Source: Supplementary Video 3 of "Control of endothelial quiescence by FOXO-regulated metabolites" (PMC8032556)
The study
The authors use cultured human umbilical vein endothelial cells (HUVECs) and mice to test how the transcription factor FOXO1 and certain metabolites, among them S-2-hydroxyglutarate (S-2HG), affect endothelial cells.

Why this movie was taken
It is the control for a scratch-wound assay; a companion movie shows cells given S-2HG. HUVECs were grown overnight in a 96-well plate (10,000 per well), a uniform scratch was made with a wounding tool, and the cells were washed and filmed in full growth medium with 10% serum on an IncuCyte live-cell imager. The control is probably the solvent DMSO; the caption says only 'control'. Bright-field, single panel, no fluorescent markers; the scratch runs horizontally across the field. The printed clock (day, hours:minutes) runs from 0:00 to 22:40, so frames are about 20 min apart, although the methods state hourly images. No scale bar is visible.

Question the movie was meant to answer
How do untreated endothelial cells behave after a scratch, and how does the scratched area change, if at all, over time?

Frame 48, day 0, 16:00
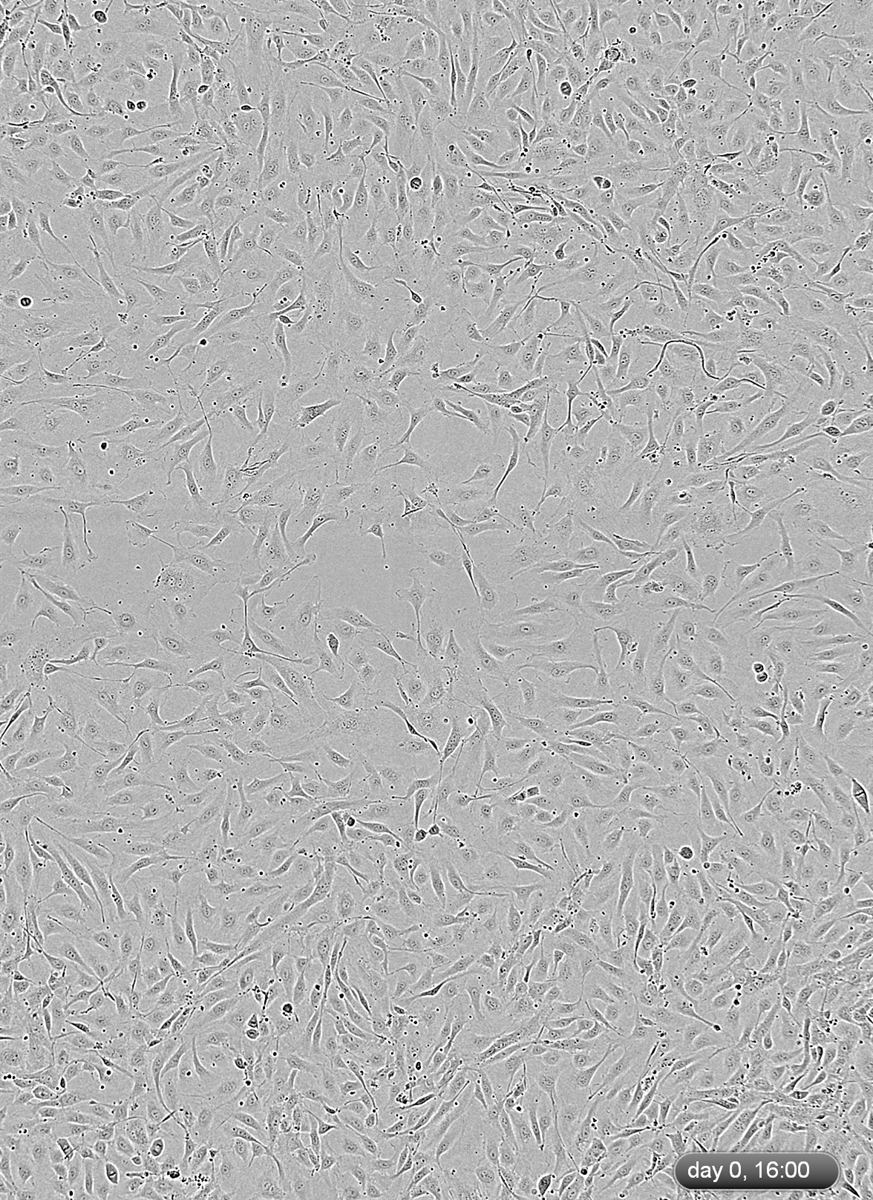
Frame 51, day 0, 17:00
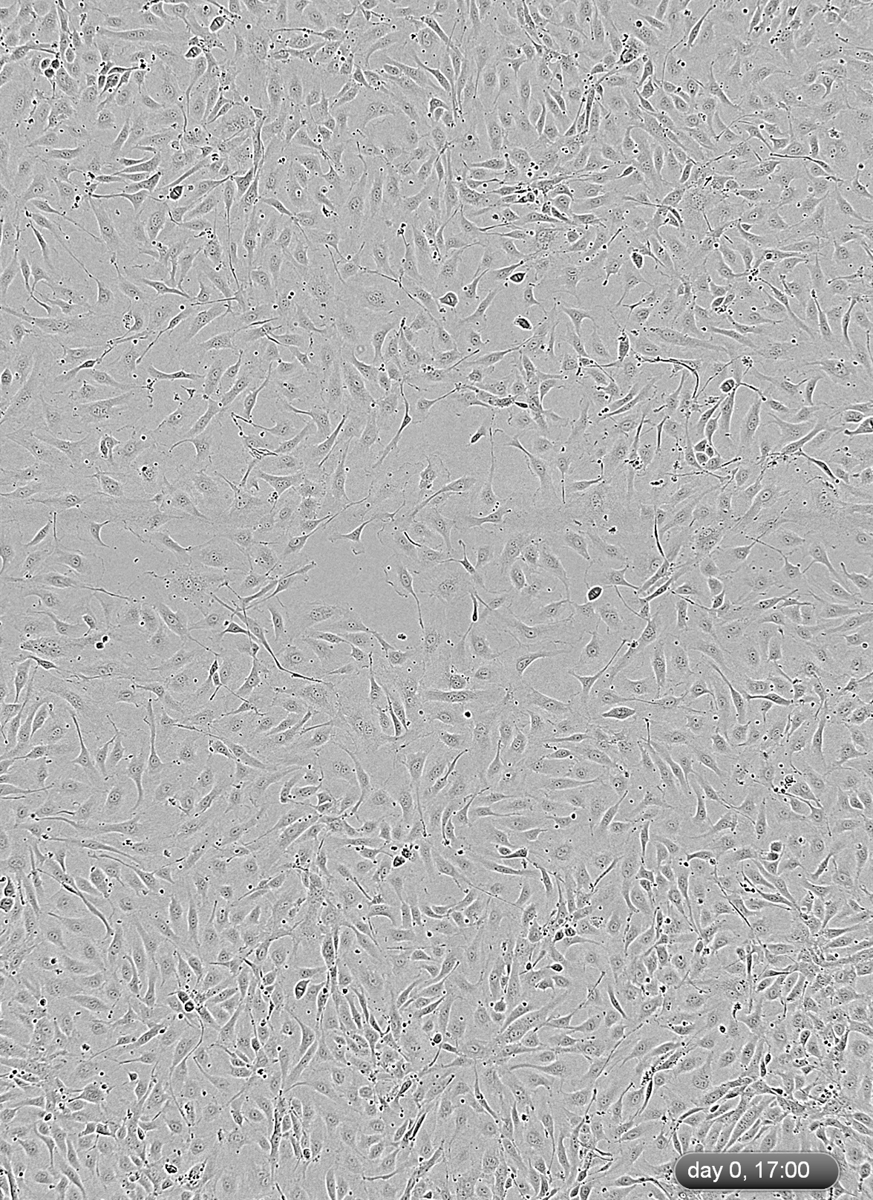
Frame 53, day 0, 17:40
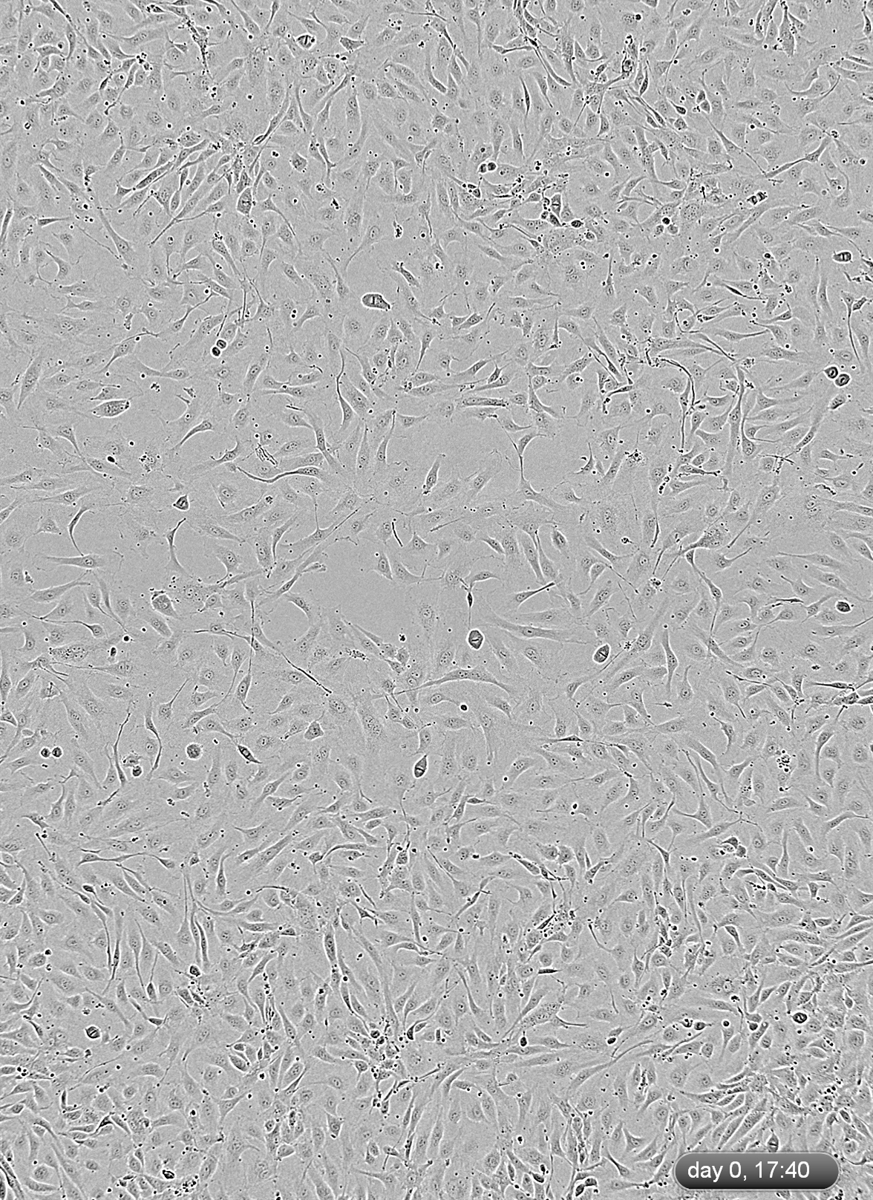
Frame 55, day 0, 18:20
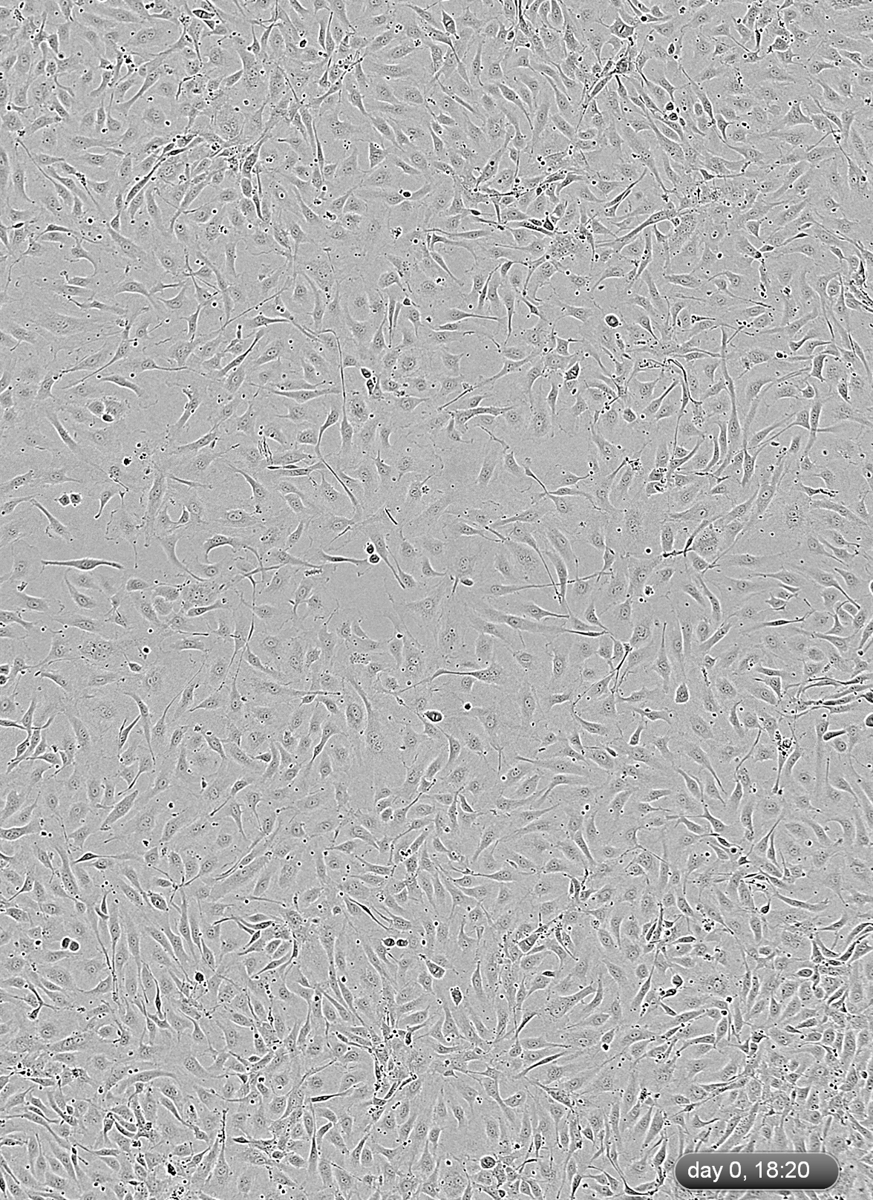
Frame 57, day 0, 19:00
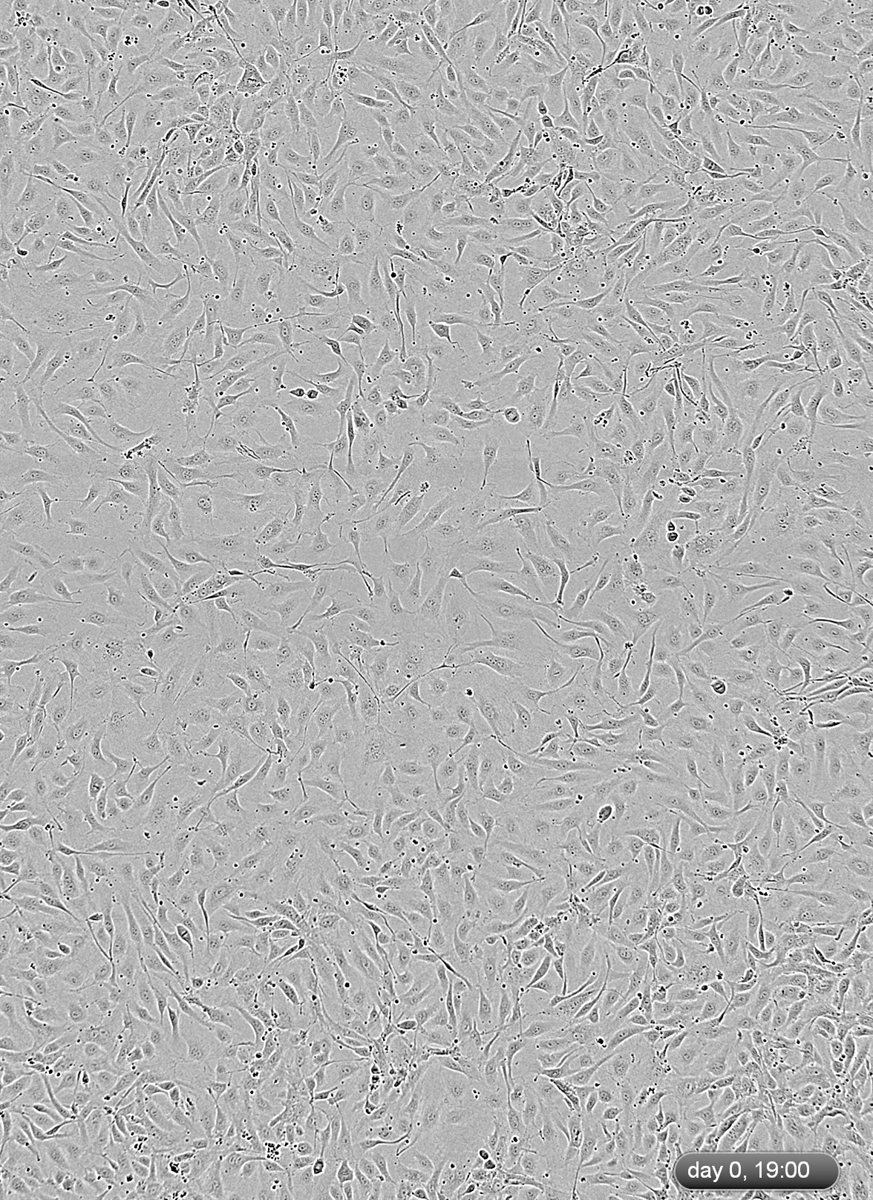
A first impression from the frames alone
Chromosomes appear to line up in cells that are still elongated. Seen: a lower-sheet cell shows a plate-like bar while still spindle-shaped at 16:00 and rounds only by 16:20. In the late close-ups several oval or tapered cells carry bars. A bridging cell elongated at 20:20 with dark bars is a pair by 20:40, and two thin curved cells lie at its site at 21:00. Established: most cultured cells round up for metaphase, although incomplete rounding is known in some cell types, including endothelial cells. Inference: slender endothelial cells may divide with part of their adhesion and shape retained, so daughters regain an elongated form quickly and may inherit the mother's orientation or unequal contents. Chromatin is not labelled.

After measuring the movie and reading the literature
Endothelial cells often align chromosomes while still elongated
In one flat-dish wound movie, 47 of 65 measurable human umbilical vein endothelial cells with a visible chromosome-like bar were still clearly elongated rather than ball-shaped, although brief rounding between the 20-minute frames cannot be excluded.

The decisive test, chromatin and membrane imaging every minute or two, cannot be run on this movie. What can be tested is whether cells with a plate-like bar are elongated and whether a round stage appears in neighbouring frames.

Most cultured animal cells become spherical before aligning chromosomes. The reader's first example holds: a lower-sheet cell is flat at 15:40, a sharp spindle with a cross-bar at 16:00, round with a bar at 16:20, divided at 16:40. Its plate preceded rounding, but it did round. The second was misread: the 20:20 bridging cell had been round at 20:00.

The population supports the observation. Of 98 barred entries chosen by eye, 65 had usable outlines: median aspect ratio 1.80, 47 at least 1.5, 11 below 1.3. The bar lay across the long axis in 39 of 47; eight did not fit. A round body was found one frame earlier in 0 of 47 and one frame later in 1 of 47, with a test that recovers both known cases.

The S-2HG movie repeats it: 29 of 52 entries at least 1.5, and two cells keep plate and taper across two frames. So the effect is not specific to control, and only 8 of 47 control cases lay in the former gap.

Evidence against complete shape retention is real. Some anaphase-like cells are blunt capsules; a dark haloed body, mostly daughters, follows in 10 of 47 control and 12 of 28 S-2HG entries; S-2HG cell #151 rounds after its plate; no control cell was shown elongated with a plate for two frames; only two control anaphase-like cells with pointed or tailed ends were verified. Incomplete or late rounding is therefore my inference, about 70% for no sustained round stage in most of these cells. Brief rounding between frames is the main rival. Adhesion, contractility, inherited orientation and unequal daughters are untested.

The source paper does not discuss mitotic shape; Methods, Fig. 3a,b and Extended Data Fig. 3 treat closure and cell cycle. PMC7619237 named isomorphic division and found it in endothelium in vivo, in 3D and after ROCK inhibition, but states that human endothelial cells in 2D robustly reach aspect ratio near 1. PMC4872764 calls elongated division rare on 2D for tumour cells. What remains new is a discrepancy in two 2D HUVEC wells, a new case of a known kind. Density, coating, donor, outlining or frame interval may explain it.

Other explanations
1. The elongated plate is an early stage and all cells round briefly before anaphase. For: cell 1, S-2HG #151, blunt capsule anaphases, 20-min gaps. Against: 1/47 caught rounding, 11/65 round plates, two two-frame S-2HG cells, two pointed anaphases. About 25%.
2. Anaphase already lengthening the cell. For: cell 2 was round, then oval; some two-band cells; plates without chromatin label can be mis-staged. Against: most show a single bar; 0/47 had a round body one frame earlier. Explains some cells; about 10% as the main explanation (overlaps with 1).
3. Bars are display or optical artefacts. For: sharpened, low-resolution bright-field. Against: bars lie across the axis and paired daughters follow. About 3-5%.
4. Crowding hinders rounding. Not measured. Elongated plates occur from f20-29 (7 of 47) and 8 of 47 lie in the former gap, so crowding is unlikely to be the only cause.
5. Wounding, coating, donor or culture stress. Seen in both wound wells; no unwounded bright-field movie exists. Cannot be excluded.

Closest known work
Nearest: PMC7619237 (Interphase cell morphology defines the mode, symmetry, and outcome of mitosis; opened). Same: endothelial cells including HUVECs can keep elongated shape through metaphase ('isomorphic' division) in vivo, in 2.5D/3D, and after ROCK or myosin II inhibition. Differs: it states that human ECs in 2D culture robustly round to AR ~1 in metaphase whatever their interphase shape (in vitro n=60). Left as new: two 2D HUVEC wells in which many barred cells measure AR 1.5-2.5 without such an inhibitor (one untreated/control, one S-2HG).
PMC4872764 (opened): elongated division along the long axis in HT1080 and MDA-MB-231 in 3D collagen, rare on 2D (8% and <5%); 2-min imaging, minimum AR >1.1. Differs in cell type and dimensionality.
PMC4268690 (opened): endothelial monolayer divisions found by recognising the rounded cell before mitosis; the passages read do not report elongated metaphases.
PMC3688943 (opened): HeLa round up on 2D and in microwells.
PMC4610218 and PMC7614879: search listing only, not opened.

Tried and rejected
First plate-angle measure gave only 22/40 near-perpendicular and 18/40 <45 deg; judged confounded by the halo beside narrow cells and replaced by an interior-only measure giving 39/47. The second was designed after seeing the first fail. First rounding test (AR<1.35) gave 0/47 but missed known cell 1; limit widened to 1.5 and both known cases found, result 1/47. Merged outlines removed by an automatic rule and separately by eye; both sets agree. FUCCI shape readout rejected as too coarse. Sampled shifts between frames are at most about 2 px and all frame differences are non-zero, so drift or repeated frames do not explain it. Not run: fast imaging, chromatin label, unwounded control, pre-mitotic AR per cell, density correlation, daughter size or respreading time. Literature limited to open PMC papers.

